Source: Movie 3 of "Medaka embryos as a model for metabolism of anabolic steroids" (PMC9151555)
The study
The authors expose medaka (Oryzias latipes) embryos to metandienone dissolved in the rearing medium, analyse the medium for metabolites by mass spectrometry, and check development, circulation and heart beat under the microscope, following fish embryo toxicity guidelines.

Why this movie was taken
It is part of the check of the heart and circulation. It is a single-panel greyscale movie of one live, unhatched embryo in its egg, in lateral view, 8 days post fertilization, reared at 26 °C. No fluorescent marker is described; imaging was probably by stereo microscope with Rottermann contrast. The supplement says it is the same embryo as in Movie 1, a 0.1% DMSO solvent control. This is unsure: the legend may have been meant to point to the embryo of Movie 2 (50 µM metandienone; the supplement says 2 days of exposure, the main text 8 days). Treat the treatment as unknown. Frame interval and scale are not given; about half of the 631 frames are duplicates.

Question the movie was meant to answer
What do the heart's shape and beating, and the blood flow, look like from the side at this stage?

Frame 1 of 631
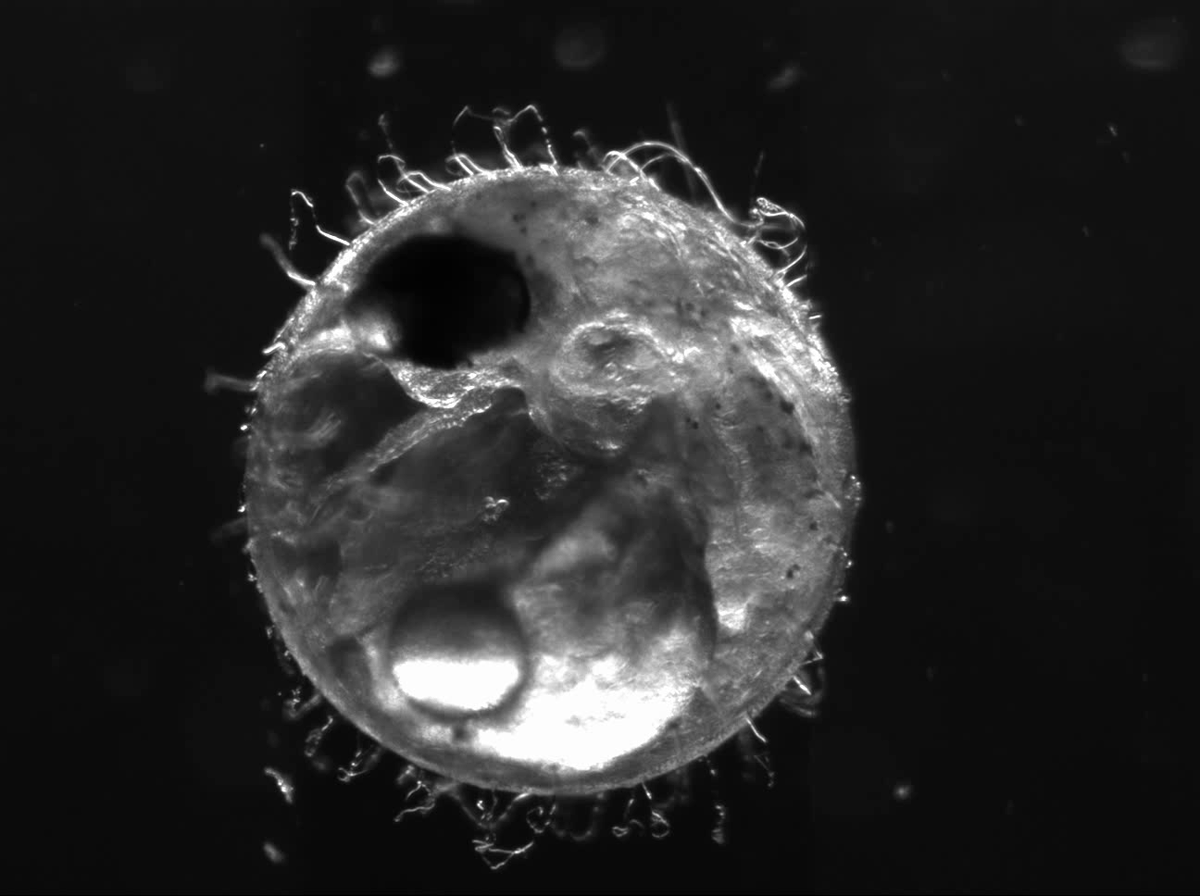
This is a live medaka a few days from its usual hatching time, still folded around its yolk inside the chorion, whose outer villi and attaching filaments fringe the egg. The large, densely pigmented eye marks the head, with the trunk curving away behind it. The rimmed oval behind the eye is probably the otic vesicle, and the rounded fold below it, toward the yolk, is probably the gill cover over the branchial arches. The sphere in the yolk is the coalesced oil droplet, a lipid store.

In medaka, blood returning from the body and from veins over the yolk enters the sinus venosus, then passes through atrium, ventricle and bulbus arteriosus to the gill arches and aorta. The heart lies between head and yolk, so the granular band running from below the eye across a wide clear space is the place to watch. It could be a vitelline vein, but its thick, beaded wall and its attachment under the head fit the heart itself, stretched into a straight tube.

The movie tests whether the heart contracts in order and keeps blood moving. The clear space around the band is wide, which could be a swollen pericardial cavity or transparent yolk; one still frame cannot separate these or show beat or flow. Because the treatment is uncertain, none of this can yet be credited to control conditions or to metandienone.

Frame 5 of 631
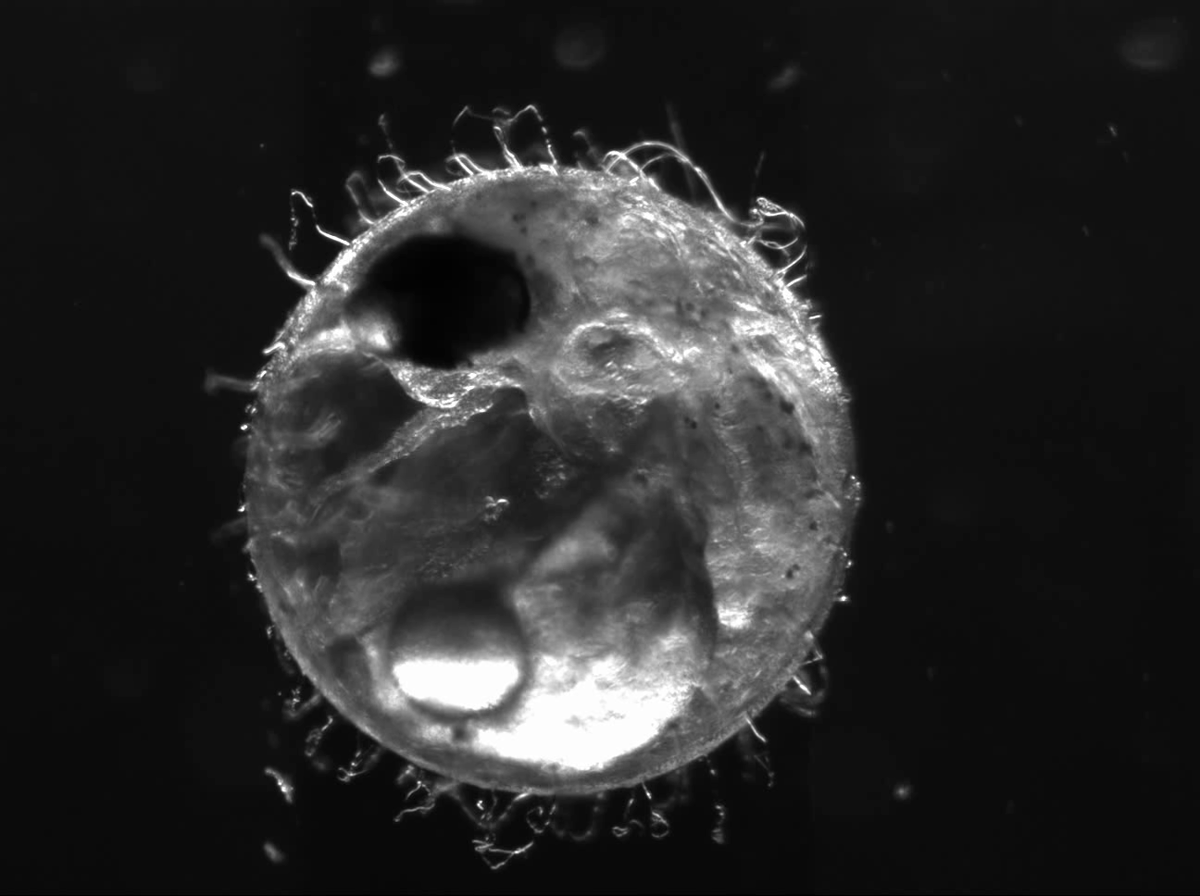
The heart tube is in the middle of a beat: a bulge travels along it toward the head. At first the tube is swollen along its middle; by the end the part nearer the yolk has narrowed and the swelling sits closer to the tissue below the eye. This fits fluid, or a wave of wall contraction, moving from the venous end toward the arterial end, though no blood cell can be followed.

The rounded fold beneath the ear makes a separate movement. Its lower margin stands out toward the yolk with a bright edge at first, then drops back almost at once and stays back. The eye, otic vesicle and oil droplet stay in place, so this is local muscle action and not a body twitch. A gill cover closing against the branchial chamber would do this, and fish embryos near hatching often move jaw and gill covers. A heart chamber emptying beneath the ear is possible from these frames alone, but this fold has no visible connection to the tube.

Less than one full heart cycle is covered, so the rate remains open.

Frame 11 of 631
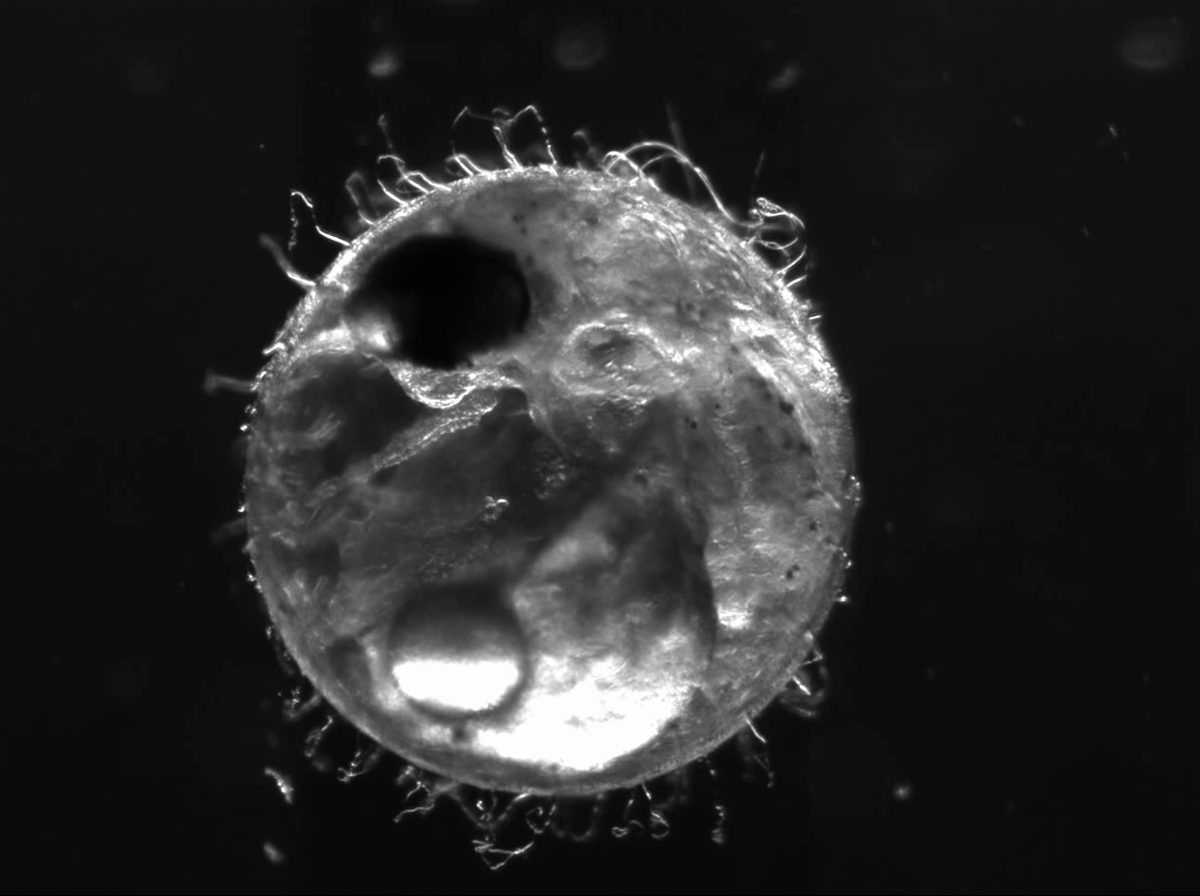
The heart tube is returning to its resting shape after the bulge has passed. At first its head-side segment presses against the bright tissue below the eye. By the end it has pulled clear as a sharply outlined tube with beaded margins, divided from that tissue by a thin dark gap, and most of the change comes midway through the interval.

The recoil reaches the head-side segment last, as expected if each beat starts near the yolk and ends at the arterial pole. The band is thus more likely the heart itself than the passive yolk vein I considered first. The beads are probably heart-wall cells, which look sharpest when the wall is still; blood cells are not excluded, but none can be followed, so flow is unproven.

The fold beneath the ear stays closed. Its slanting front edge does not move with the tube, which weakens the idea that it is a second heart chamber.

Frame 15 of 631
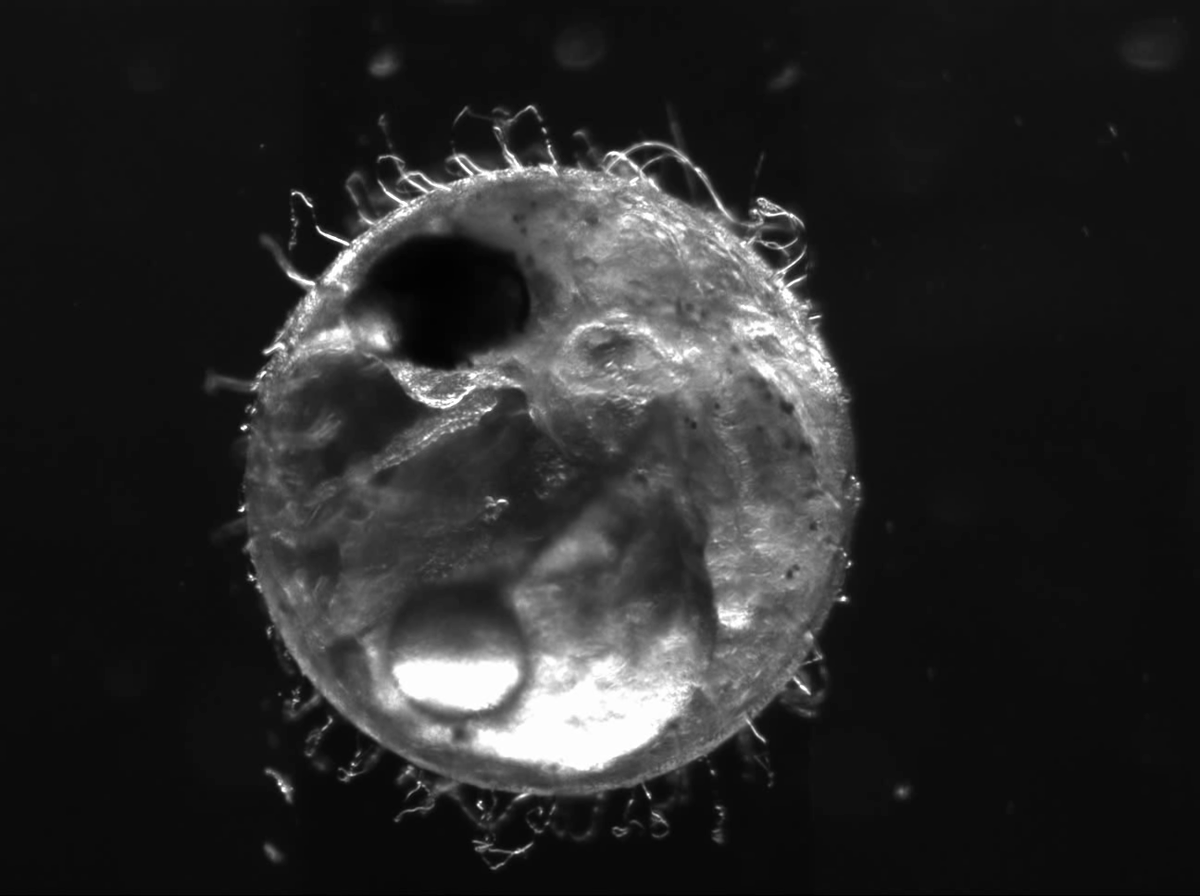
The heart shows no resolvable movement over this interval. The tube keeps its sharp, beaded outline and the dark gap above it, and a narrow waist now separates the thick head-side segment from a short, slimmer segment near the yolk. The waist could be the boundary between ventricle, toward the head, and atrium, toward the yolk, but nothing here labels the chambers.

The tube is therefore holding the shape it had just reached, perhaps the pause between beats. Because about half the frames are duplicates, the real time covered may be very short, so this is not evidence of a slow or arrested heart. The beads along the tube do not shift detectably either, which gives no support for blood cells streaming past and makes wall cells more likely. The fold beneath the ear also stays closed. Rate and chamber order remain open.

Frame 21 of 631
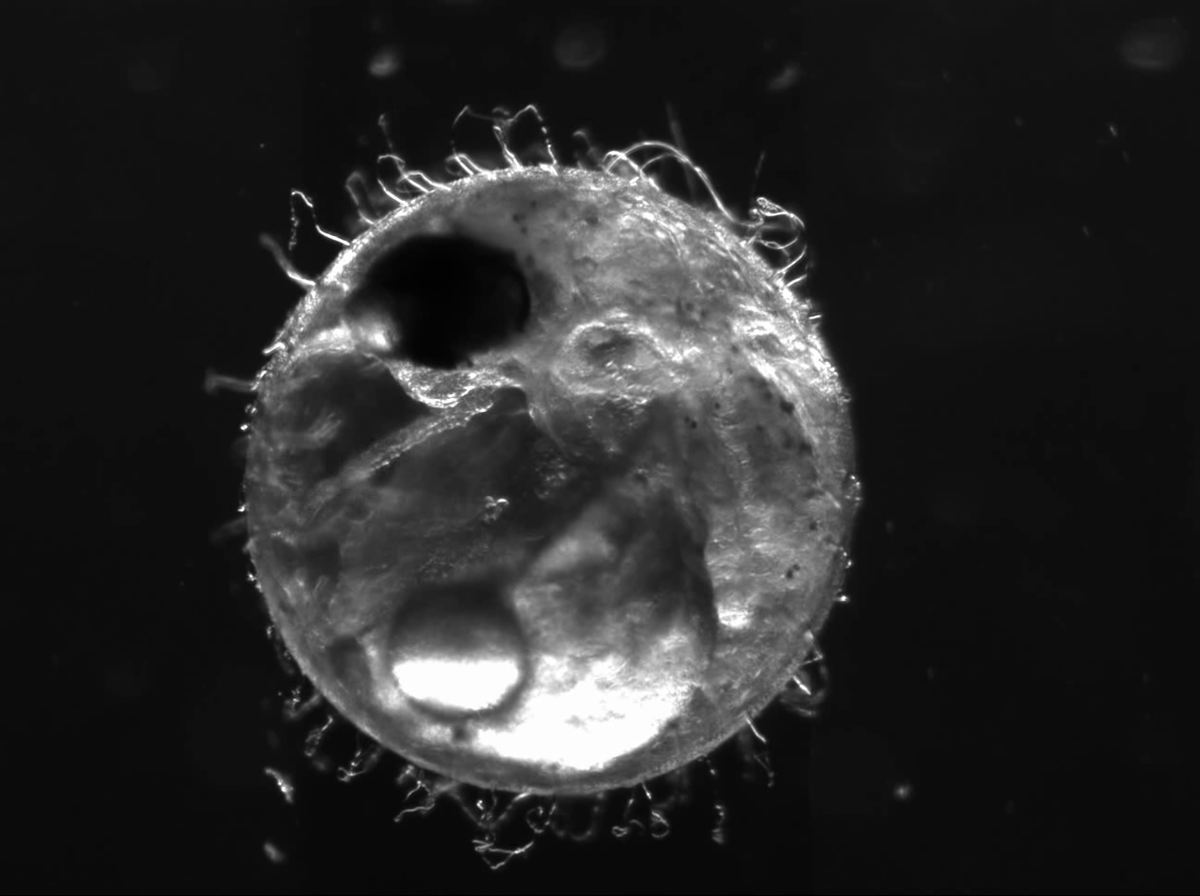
A new beat begins at the yolk end of the heart tube. The slim segment nearest the yolk changes first, broadening and blurring while the rest of the tube still holds its beaded resting shape. By the end the movement has spread toward the head: the tube straightens, the waist between its two segments becomes less distinct, and the outline runs without a break farther across the clear space. The end beneath the head barely moves, so the heart is probably anchored there.

In a vertebrate heart the beat normally starts at the venous end, and this order puts that end on the yolk side. The atrium or sinus venosus probably contracts there and pushes fluid into the head-side segment, although passive stretching could look similar. The beads blur into streaks along the tube, most likely from a shifting wall, so flow is still unproven.

The fold beneath the ear stays closed throughout, so it takes no visible part in this beat.

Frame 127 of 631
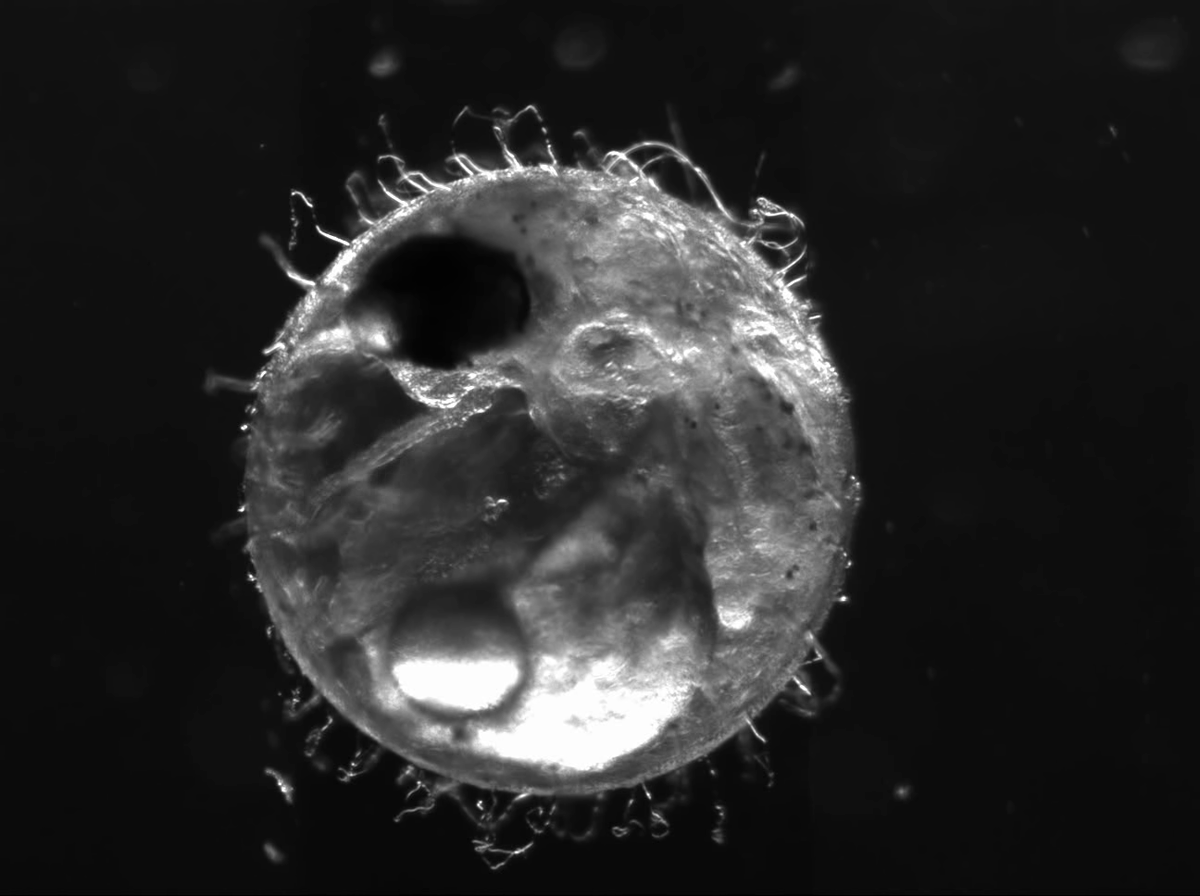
The heart keeps beating on the same plan several cycles later, with one cycle spanning about 21 frames; duplicate frames and an unknown interval prevent conversion to beats per minute. The tube is compact and beaded through the middle of the cycle. Near the end the yolk-side segment moves first, the tube straightens, and swelling begins to spread toward the head. This return to the same shapes fits repeated muscle contraction and relaxation.

The fold beneath the ear now opens: its thin, rounded lower margin stands out toward the yolk through most of one heart cycle and then drops back. It had stayed closed through the preceding beats until shortly before this interval, so it is not filling and emptying with each one. A gill cover or throat moved by its own muscles explains this better than a ventricle.

The tissue just behind the ear also moves in short bursts out of step with the heart, probably the pectoral fin beating. Eye, ear and oil droplet stay fixed, so the embryo is making small local movements without twitching its body.

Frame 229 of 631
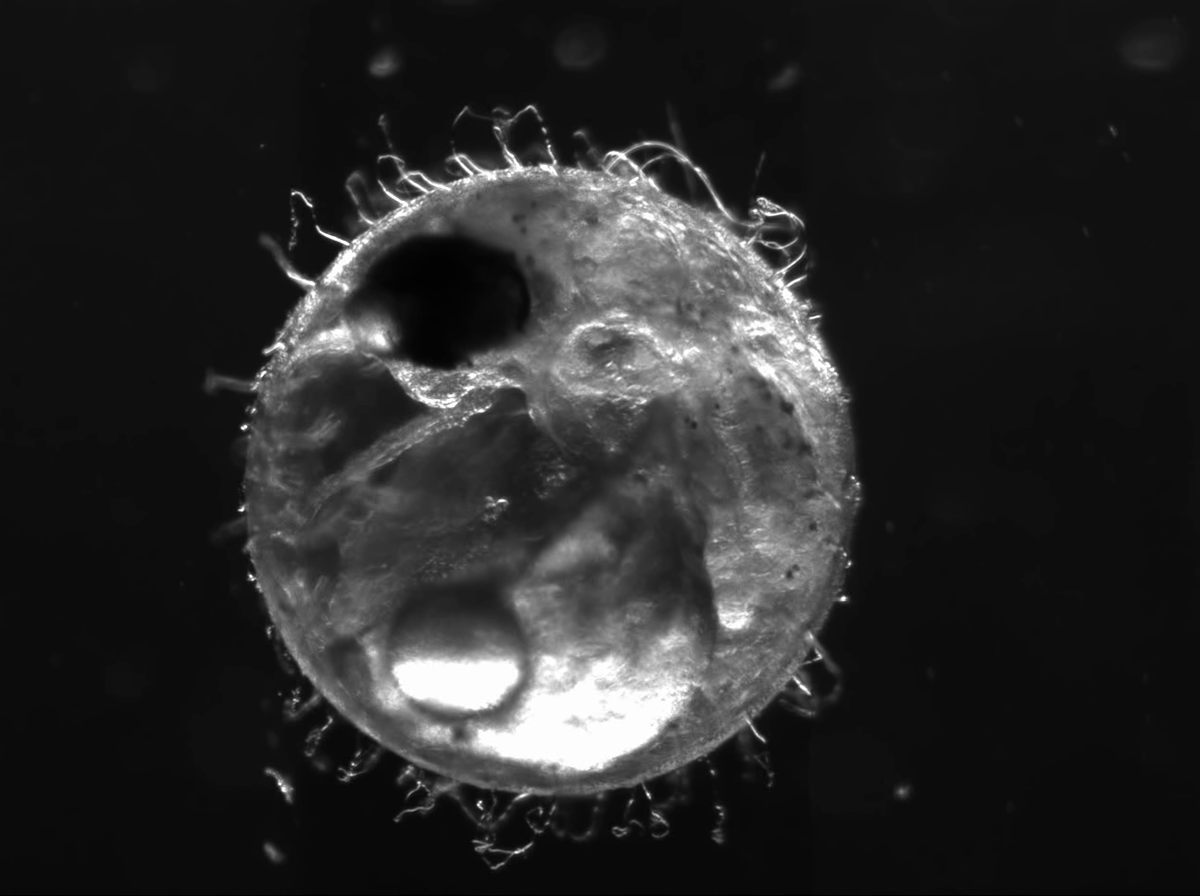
The heart is holding a steady rhythm: after several more beats, one cycle still takes about 21 frames, with no visible drift in its pattern. The tube starts straight and swollen, becomes compact and beaded within the first half of the cycle, stays that way past the middle, then straightens again from the yolk end. That repeatability fits regular pacing; in other fish the pacemaker lies where the sinus venosus joins the atrium, and the start of each beat near the yolk agrees with this, though no electrical activity is measured here.

The fold beneath the ear stays mostly closed through this whole beat, with only slight movement of its margin. A ventricle would have to fill and empty once per beat, so this is further evidence that the fold is not part of the heart.

Bright specks in the clear space stay fixed through the cycle, so they are not circulating blood cells. The trunk behind the head shows no shimmer of passing blood cells either, although they might be hidden by the tissue. The space around the heart is wide but does not change.

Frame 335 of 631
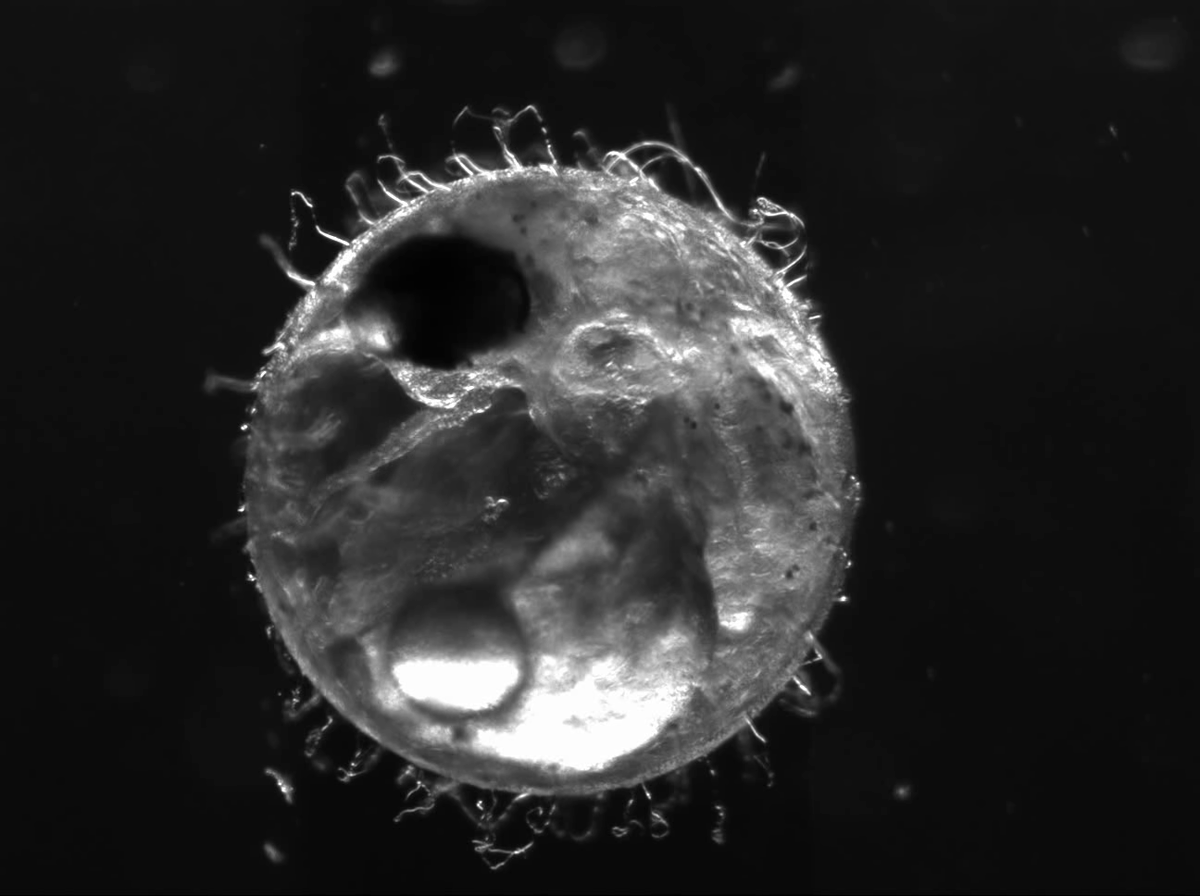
The heart keeps its cycle of about 21 frames more than halfway through the movie, so its pacing and the movement of its walls have not visibly drifted.

Within the beat, the tube spends unequal time in its shapes. It starts close against the bright tissue below the eye, then stands clear as a compact, beaded tube for roughly half the cycle. It then straightens from the yolk end and swells over only a few frames before pressing against that tissue again. A long still phase and a brief travelling swelling fit a pause between beats followed by quick contraction at the yolk end, which fills the head-side segment.

The fold beneath the ear has now stayed closed for several beats in a row while the tube goes on beating. It therefore cannot be a chamber that the tube fills. The space around the heart has not changed. Regular beating alone does not show that the muscle is healthy, nor does it prove effective blood flow.

